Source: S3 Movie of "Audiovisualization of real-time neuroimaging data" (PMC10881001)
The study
The authors turn brain imaging recordings into colour-coded movies with matching sound, so that activity over time can be both watched and heard.

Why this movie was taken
It is the microscopy example. An adult wild-type C57BL mouse received AAV9.Syn.GCaMP6f in barrel cortex, sparsely labelling layer 5 neurons; their apical dendrites were imaged with SCAPE light-sheet microscopy through a glass window, head-fixed and awake, with no stimulus described. GCaMP6f brightens when calcium rises. The movie is not raw fluorescence: it is rebuilt from 43 spatial components, each multiplied by its time course. Brightness reports activity; hue (HSV map) marks a component's lateral position, not depth or cell type. Panels are maximum intensity projections: top view (large, upper), with side views below and at lower right. Acquisition was 9.4 volumes per second in a 60 s trial; volume 374 x 1032 x 174 µm. Printed clock 0.1 to 56.9 s; scale bar 100 µm. The soundtrack plays above-threshold events as piano notes.

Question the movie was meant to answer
When and where does calcium change in the labelled apical dendrites, and how does activity in different components relate in time?

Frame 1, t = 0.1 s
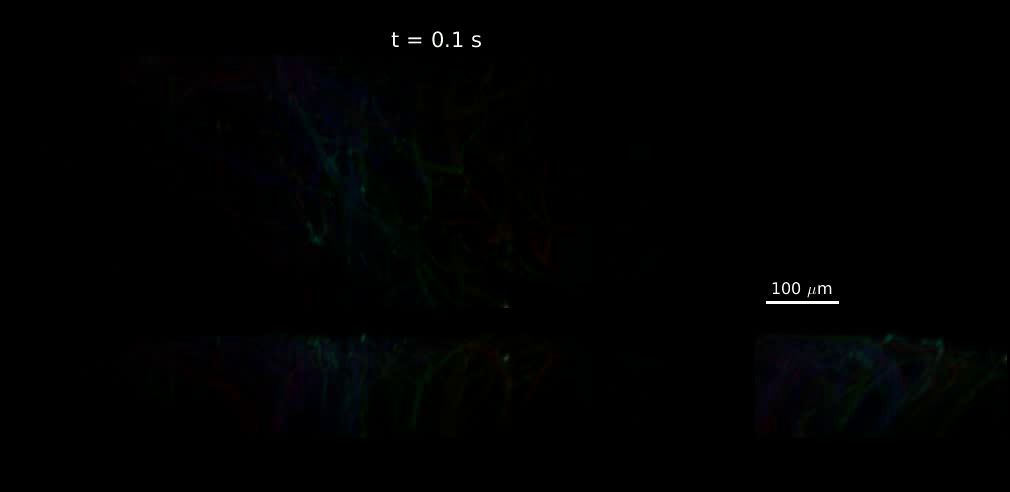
Layer 5 pyramidal neurons, whose cell bodies lie far below this volume, send apical trunks toward the brain surface, where they branch into tufts. The side views catch this architecture: steep trunks rise and splay beneath the surface, and the top view shows their oblique, overlapping branches. From other work, tufts receive long-range cortical and thalamic input, while back-propagating action potentials arrive from the soma. Calcium enters through voltage-gated channels and NMDA receptors, and when the two streams coincide, a regenerative dendritic spike can flood much of the tuft. GCaMP6f reports this calcium rather than voltage, rising within tens of milliseconds and decaying over hundreds.

With the mouse awake and no stimulus described, the movie asks which dendrites activate spontaneously, and whether together or separately. Each component has a single time course, so timing can be compared between components but spread within one cannot be followed; a component need not be one whole neuron.

At 0.1 s the dendrites are mostly quiet, with calcium probably near resting level: the arbor is barely visible until brightened eightfold. A few compact spots near the surface stand out, perhaps local branch points or overlapping processes, but one frame cannot show whether they are active.

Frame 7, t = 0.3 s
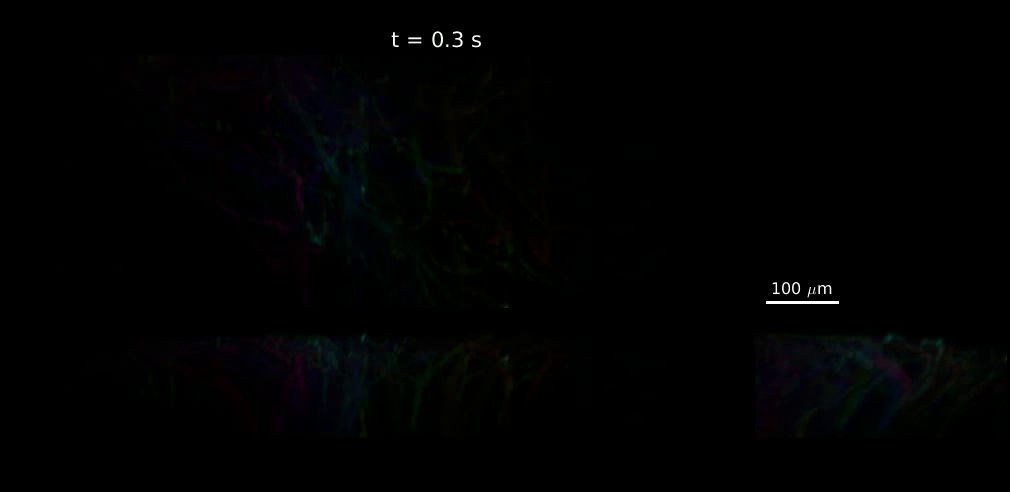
One dendritic arbor has begun to take up calcium while most of its neighbours stay near their starting level. GCaMP6f signal in this component rises slightly by 0.2 s and then clearly by 0.3 s, picking out a branched tuft more than 200 µm across and, in the side views, part of a steep process beneath it. The linked branches and trunk-like process suggest one pyramidal cell's apical dendrite, though the component could combine several.

The rise over one or two volumes fits calcium channels opening during back-propagating action potentials or a dendritic spike. The signal is still dim as recorded, so this may be a small event or only its onset. The branches brighten together because they share one time course, so this is no evidence of a tuft-wide spike.

Overlapping dendrites stay nearly steady, which argues against a shared brightness change or a population-wide burst. The compact spots near the surface also barely change, so they were probably not firing transients.

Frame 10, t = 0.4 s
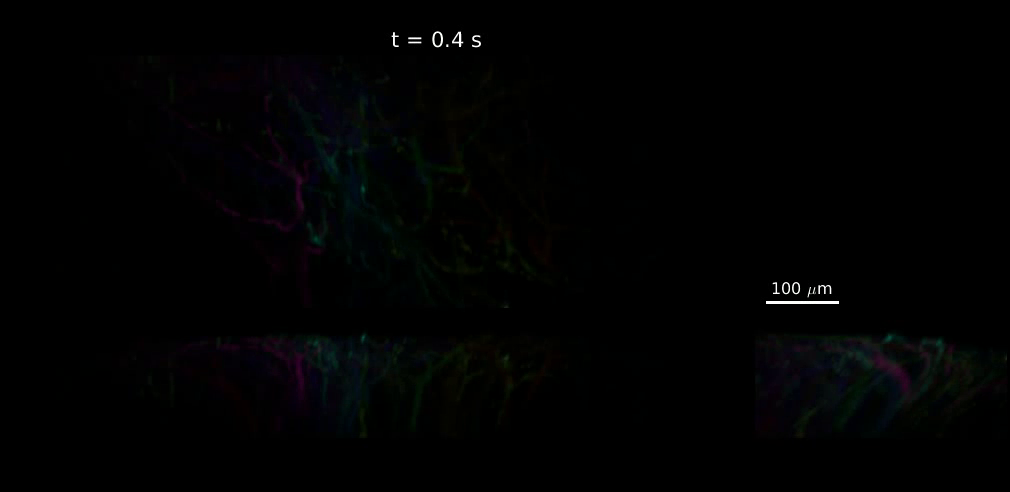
The same dendritic arbor is still accumulating calcium, so the dim signal at 0.3 s was part of an event's rise, not its peak. Its trunk now stands out in the side view, climbing steeply and dividing just beneath the surface into branches that run sideways through the tuft. This continuity strengthens the case for one layer 5 cell's apical dendrite, though it does not prove it.

GCaMP6f signal has now climbed from about 0.2 to 0.4 s, roughly two volume intervals, and about doubles in the last of these. A single action potential usually brings this indicator near its peak within about 100 ms, so calcium is probably still entering, perhaps through a short burst of back-propagating spikes or a longer dendritic spike. Slow sampling or smoothing of the time course could also stretch the rise.

Neighbouring dendrites change far less, but not all are flat: the compact spots on a central group gain about a quarter. Activity is still dominated by one arbor, as expected if this cell received its own effective input, yet a weaker rise may be starting beside it.

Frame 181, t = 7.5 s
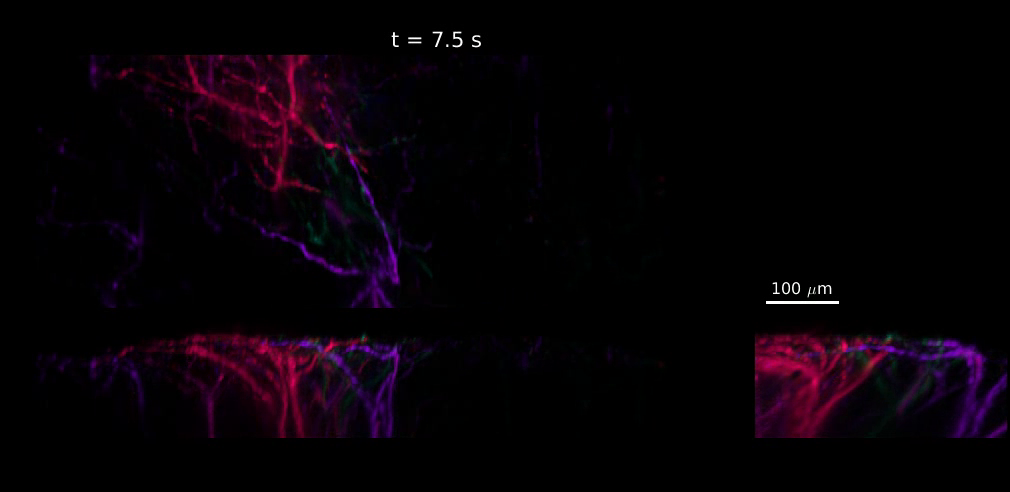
The early single-arbor event proves to be the start of a staggered recruitment, after which groups of apical dendrites take turns holding high calcium. Within about half a second of the first arbor's onset, a central group and a broad arbor on the far side brighten almost together, and a forked arbor between them follows by 1.5 s. The first arbor peaks near 1.2 s and has faded by 2.6 s; the far one is gone by 3.9 s. The central group stays bright from about 1 to 5.5 s. The compact spots near the surface at the start are among its brightest points and rise more than fivefold, so they belong to active dendrites. A group at the edge of the volume starts by 4.9 s, then an overlapping component strengthens; both remain bright at 7.5 s.

Single-spike GCaMP6f transients decay within hundreds of milliseconds, so rises of about a second and signals lasting several probably reflect repeated bursts or dendritic spikes, although smoothing and display saturation could contribute. The overlapping handovers follow no steady path across cortex, arguing against a simple travelling wave. The central and last components also include distant processes, suggesting several co-active cells in each.

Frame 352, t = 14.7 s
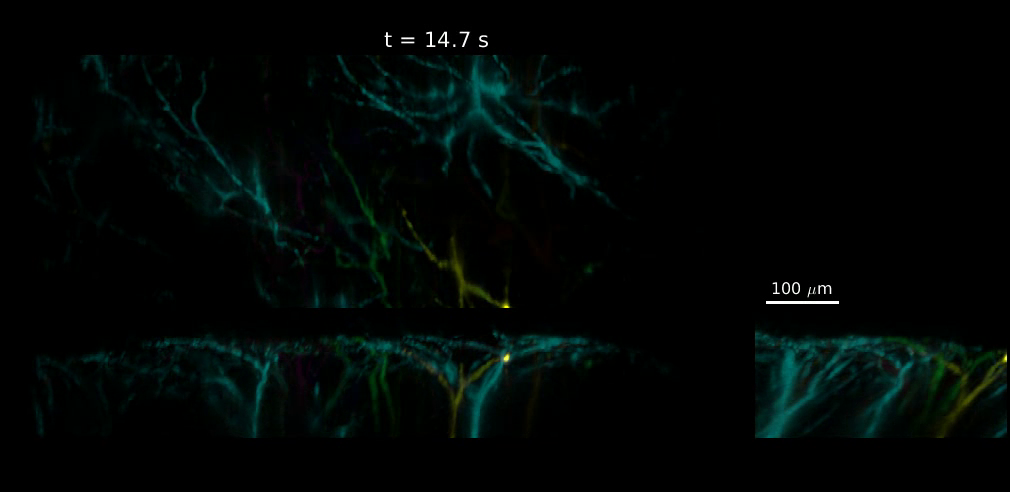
Activity keeps passing between dendritic groups, then recruits several at once. The arbors active at 7.5 s have faded by 9.5 s, when a compact arbor starts; it is bright from 10.0 to 11.4 s and largely cleared by 12.9 s. A trunk on the far side flickers at 8.7 s, dims, then stays bright from about 9.8 to 14.0 s, again suggesting repeated firing or dendritic spikes rather than one action potential.

The largest event begins near 12.2 s. Within a few volumes the first arbor, a small forked arbor, several central dendrites and a component with two steep trunks about 300 µm apart all brighten; total signal peaks at 12.9 s and most groups are much dimmer by 14.7 s. The two trunks each carry a tuft, strengthening the case that one component can hold several cells. The shared onset suggests common drive, perhaps long-range input or arousal, neither of which is recorded here. Whisking is a weaker candidate, since uncued whisking bouts evoked no robust calcium response in such tufts in another barrel cortex study (PMC11677229). The decline suggests pumps and exchangers clearing calcium faster than it enters. The small forked arbor stays active, so the cells do not all switch off together.

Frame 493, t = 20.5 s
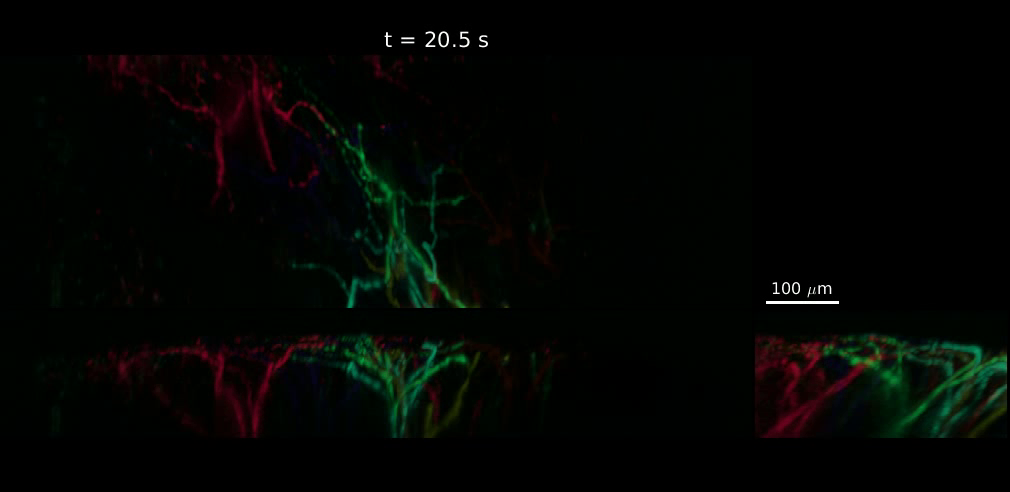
Activity swells as several dendritic groups overlap, falls to a near-lull, then restarts in different cells. By 15.7 s GCaMP6f signal is high in at least three components, including the first arbor, which fires again, and one with well-separated thick processes; most fade within about a second as a central arbor takes over. That arbor stays bright from 16.6 to 17.6 s, dims by 18.6 s and is almost gone by 19.5 s, probably because firing stopped and pumps and exchangers caught up. The smaller arbor still active at 14.7 s dims, then rebrightens at 16.7 s, supporting repeated bursts rather than one slow decay. The far-side trunk also returns, from about 17.4 to 18.8 s.

Little is active at 19.6 s except a weak group with two closely spaced trunks, which has started alone near 19.0 s. It holds steady for over a second before two interleaved central groups go from near-dark to clearly active between 20.2 and 20.5 s, their branches overlapping above converging trunks. Their tufts adjoin it, so they may share inputs, but the long delay argues against one synchronous trigger for all three. Fluctuating arousal or long-range input could set the lulls; neither is measured, and independent cells could also fall silent together by chance.

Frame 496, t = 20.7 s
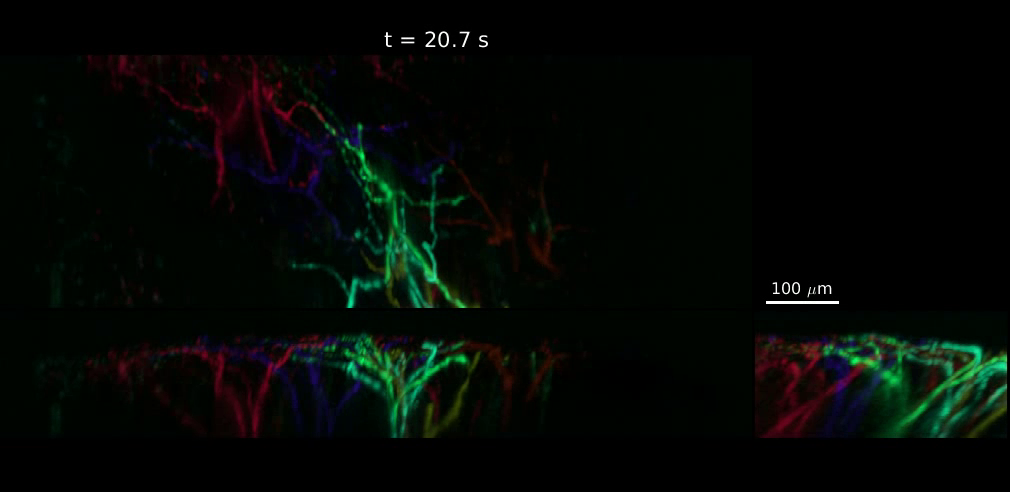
Calcium activity spreads to more dendrites within about two volumes, turning the staggered restart into a near-synchronous recruitment. One group, whose steep processes rise between the two-trunk group and the bright central dendrites, goes from barely detectable to clearly branched. Dim dendrites on the other side of the centre brighten over the same interval, and both interleaved central groups gain more GCaMP6f signal, each by over a half. Rises this fast fit calcium entry during somatic spike bursts or dendritic spikes.

The two-trunk group stays nearly steady, so this is not a uniform gain in display brightness. Onsets this close together across some 200 µm suggest a shared input, such as long-range axons reaching several tufts. Chance overlap is possible, and at 9.4 volumes per second the firing order cannot be resolved.

The two-trunk group had been active for more than a second by then, so any common trigger acted on these dendrites but not on it.

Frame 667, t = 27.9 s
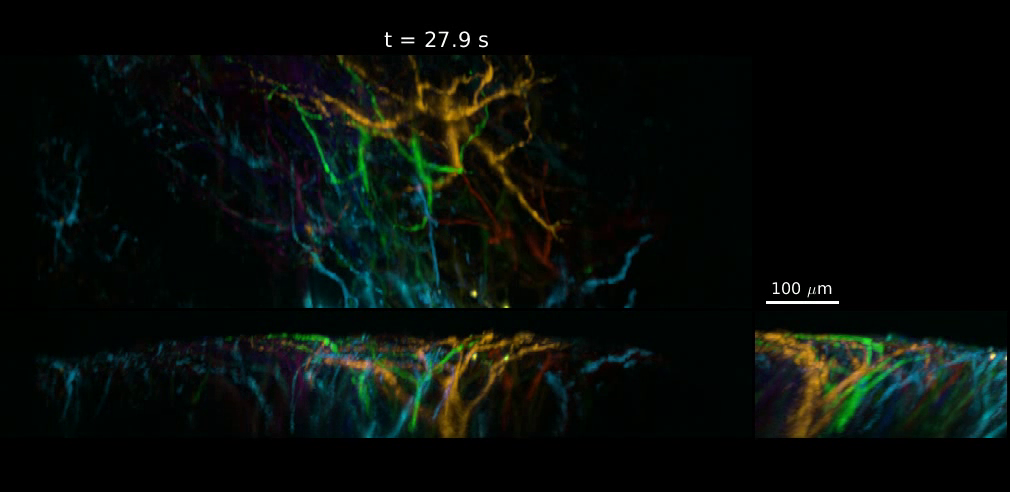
The near-synchronous recruitment at 20.7 s breaks up, and the dendrites return to taking turns. The two-trunk group is dark by 21.5 s and one interleaved central group is weak by 21.9 s, while the other stays bright through 23.1 s and an additional small tuft peaks near 22.3 s. Any shared input was therefore brief or acted unequally. The dim group that joined at 20.7 s fades, then returns strongly by 23.1 s alongside the broad far-side arbor. They do not end together: the first is already down by a third at 24.2 s, when the far arbor is near its peak, though both are almost gone by 25.4 s. The first arbor and a wide tuft add briefer events at about 24.5 s.

A cluster near the edge of the volume then dominates for over a second while most other dendrites quieten. It includes processes about 300 µm away, so it probably combines several cells. It is still bright when a thick trunk feeding a tuft some 350 µm wide starts at 27.2 s, and by 27.9 s that tuft is intense with an intermingled neighbour. This is another handover rather than a restart from silence, so it says little about network-wide drive.

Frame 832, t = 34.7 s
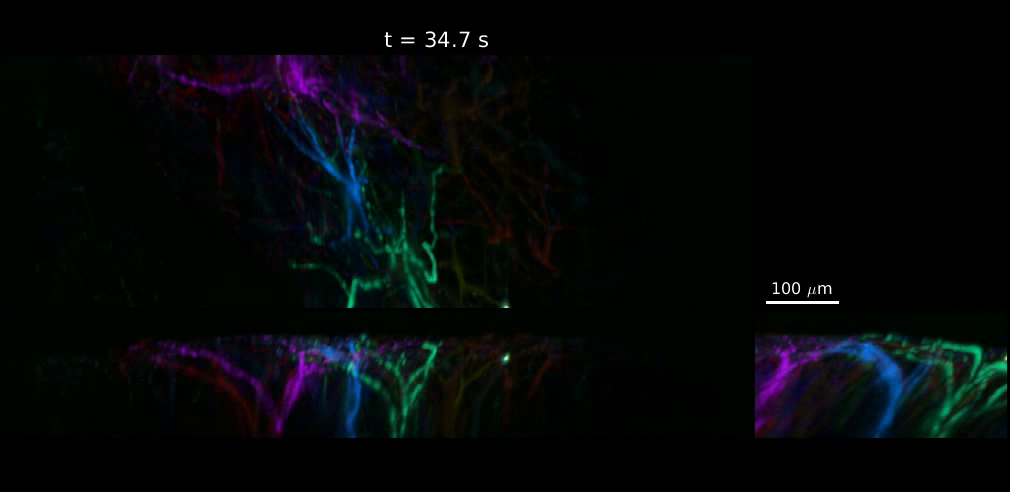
The same dendrites fire repeatedly but with changing partners, so co-activity here looks flexible rather than locked into fixed ensembles. The wide-tufted arbor and its neighbours lose most of their GCaMP6f signal by 28.9 s, and the field is nearly dark at 29.3 s. This lull ends in one group only: a central arbor with a forked trunk, one of the two that restarted together at 20.5 s, is intensely active almost alone from 29.7 to 30.3 s. Strong dendritic calcium therefore does not need population-wide recruitment; that cell's own tuft input or a somatic burst could suffice.

By 31.2 s it dims as the wide tuft returns together with the first arbor, and by 32.1 s both are near their strongest alongside a group at the edge of the volume. Nearly all are weak by 33.6 s except the small forked arbor, consistent with reduced firing and calcium clearance. The central arbor then reactivates by 34.7 s, now alongside two groups that were silent during its solo event.

Cell-specific input probably selects who fires. Lulls end sometimes in one group and sometimes in several, so a network-wide switch is not required, and chance overlap of independent bursts remains possible.

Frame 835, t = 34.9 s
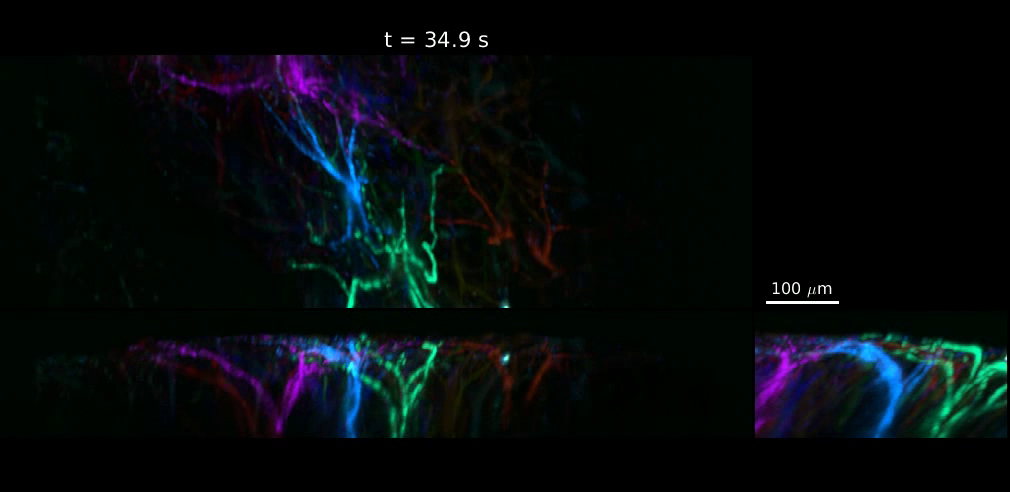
Calcium is still rising in the dendrites that reactivated by 34.7 s, and another arbor is joining them. Over about two volumes, GCaMP6f signal grows clearly in the thick trunk that arches beneath the surface and in the neighbouring group with several steep processes, and slightly in the third group. These events were therefore still building at 34.7 s, with calcium entry outpacing clearance, probably through continued spike bursts or dendritic spikes. On the far side of these dendrites, a previously faint arbor becomes a clearly branched tuft with processes beneath it.

A dim arbor beside this newcomer and a faint trunk near the third group weaken meanwhile, so this is not a uniform gain in display brightness. The overlapping rises suggest that shared excitatory drive, perhaps long-range input or arousal, ended the lull at 33.6 s. The newcomer's lag could reflect weaker or later input to its tuft, though chance overlap remains possible.

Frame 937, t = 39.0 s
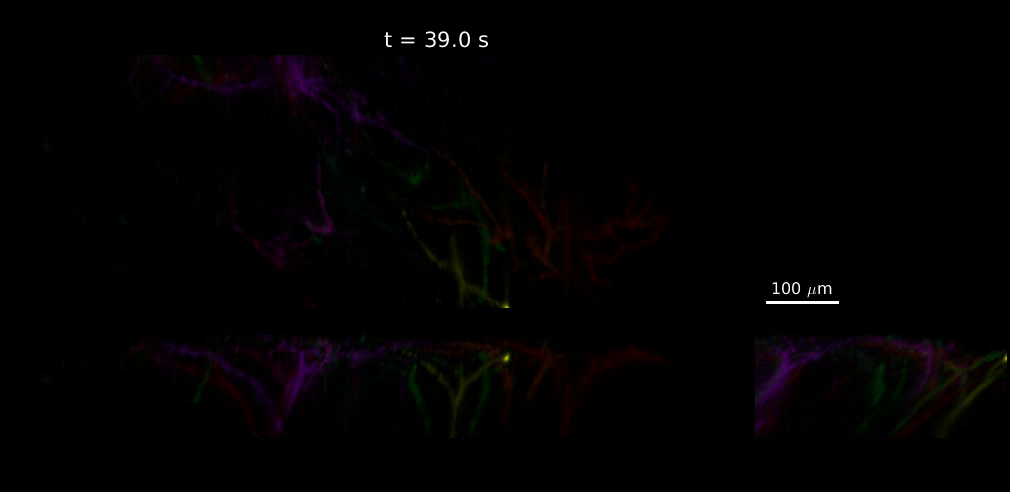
Two waves of dendritic activity pass, each ending in a near-lull. The group with several steep processes loses most of its GCaMP6f signal by 35.7 s, while the arching trunk stays bright through 36.2 s and dims by 36.9 s, so firing probably stopped at different times. The late-joining arbor dims, then is already rebrightening by 36.9 s and is intense by 37.7 s. It lagged the first wave but leads the second, so consistently late or weak input cannot explain its timing.

The second wave recruits several groups between 37.0 and 37.7 s, including a component with trunks over 300 µm apart, probably several cells, a steep-trunked group at the edge and, weakly, the first arbor. Nearly everything is weak by 39.0 s; the drop within 0.7 s fits GCaMP6f decay once calcium entry falls.

A small forked arbor and the broad far-side tuft both rise at 35.6 s, fade, then return together at 38.3 s. This is not a fixed pair, because the small arbor was strong at 14, 17 and 33 s while the far tuft was dark, and the far tuft was strong at 23 to 24 s while the small arbor was weak. Partners therefore still look flexible.

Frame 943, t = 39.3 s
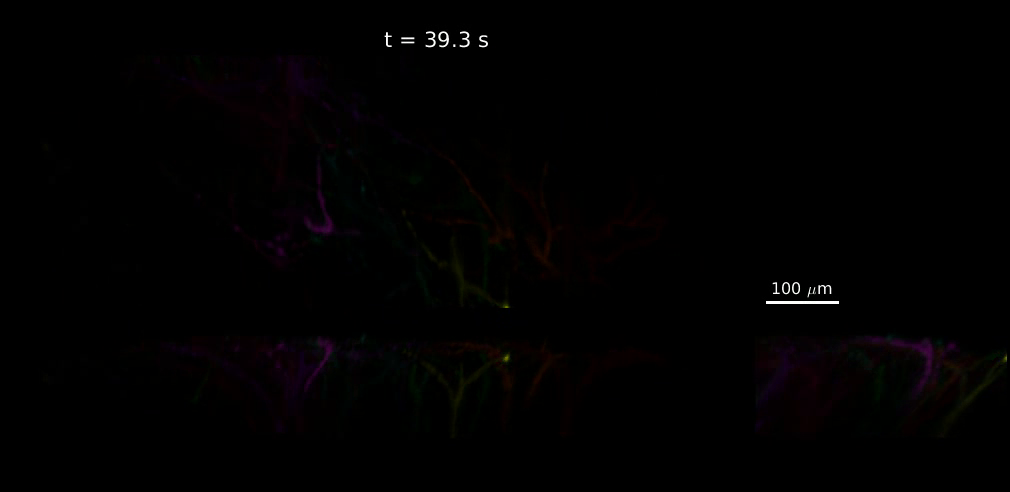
The lull deepens as most dendrites clear calcium, while one apical dendrite starts a new event against that trend. Between 39.0 and 39.3 s, GCaMP6f signal falls severalfold in the steep trunk at the edge of the volume and its long surface branches, and the broad far-side tuft fades too. Losing most of the signal in about 0.3 s fits pumps, exchangers and indicator decay after firing has largely stopped.

The exception is a hooked process between these groups. It was weakly lit at 39.0 s, dims by about a third at 39.2 s, then regains that level by 39.3 s, and the side view shows it as a trunk bending over just below the surface. A return within one volume interval while neighbours fall suggests fresh calcium entry, probably from a spike burst or dendritic spike, though the signal is still small. A broad group near the edge also begins to glimmer. Whether this is one cell's own firing or the first sign of a wider restart cannot yet be told.

The small forked arbor dims more slowly than the broad tuft, so they do not decay alike.

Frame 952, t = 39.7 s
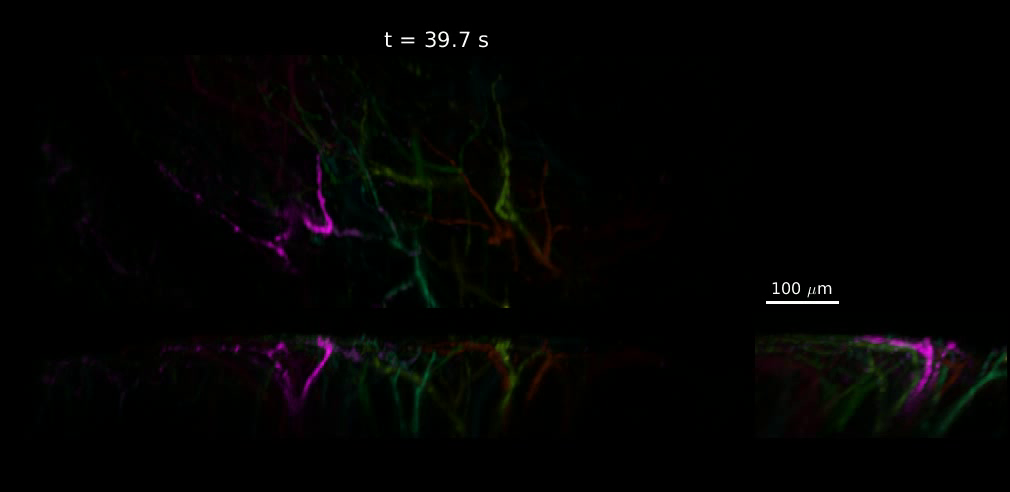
The lull ends as calcium rises in several central dendrites a few hundred milliseconds after the hooked dendrite started nearly alone. The hooked dendrite's GCaMP6f signal climbs steadily, nearly fourfold from 39.3 to 39.7 s, with no sign yet of levelling off. Its side view now shows two limbs converging on a deeper trunk, so the hook is probably one limb of a forked apical dendrite. A rise that keeps going for some four volumes points to continued spike bursts or a dendritic spike rather than one action potential.

Central groups become visible at 39.6 s and clearly branched by 39.7 s, across roughly 200 to 300 µm. Meanwhile the small forked arbor keeps fading, ruling out a uniform display change. Near-synchronous onsets suggest shared long-range input or a rise in arousal, with spike bursts or dendritic spikes admitting calcium. The hooked cell may simply have responded first; its two-to-three-volume lead does not show that it triggered the others.

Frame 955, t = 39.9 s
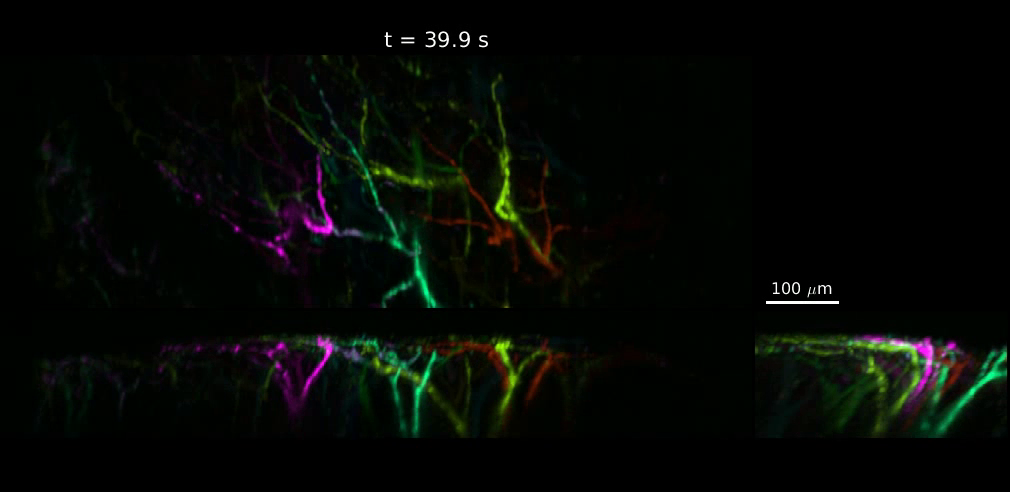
Calcium keeps building in every dendritic group of the joint restart, but by unequal amounts. Over about two volumes, GCaMP6f signal roughly triples in the group with two steep trunks and in the neighbouring group, whose looped branch point sits on a forked trunk. It about doubles in the dendrites interwoven with that trunk. The hooked dendrite, which started first, gains about a third, and its brightest parts now reach the display's ceiling. The rise continues 0.3 s after the central groups became visible, longer than a single action potential usually needs, so continued spike bursts or a dendritic spike are probably still admitting calcium.

The small forked arbor does not rise, so this is not a display change. Neighbours within tens of micrometres gain by different factors, which suggests that a shared trigger, if there was one, was scaled by each cell's own inputs or excitability, or that each is at a different point in its own event.

The looped group also includes a thick oblique process over 100 µm away. Both slope toward each other with depth, so they could join below the volume or belong to separate, co-active cells.

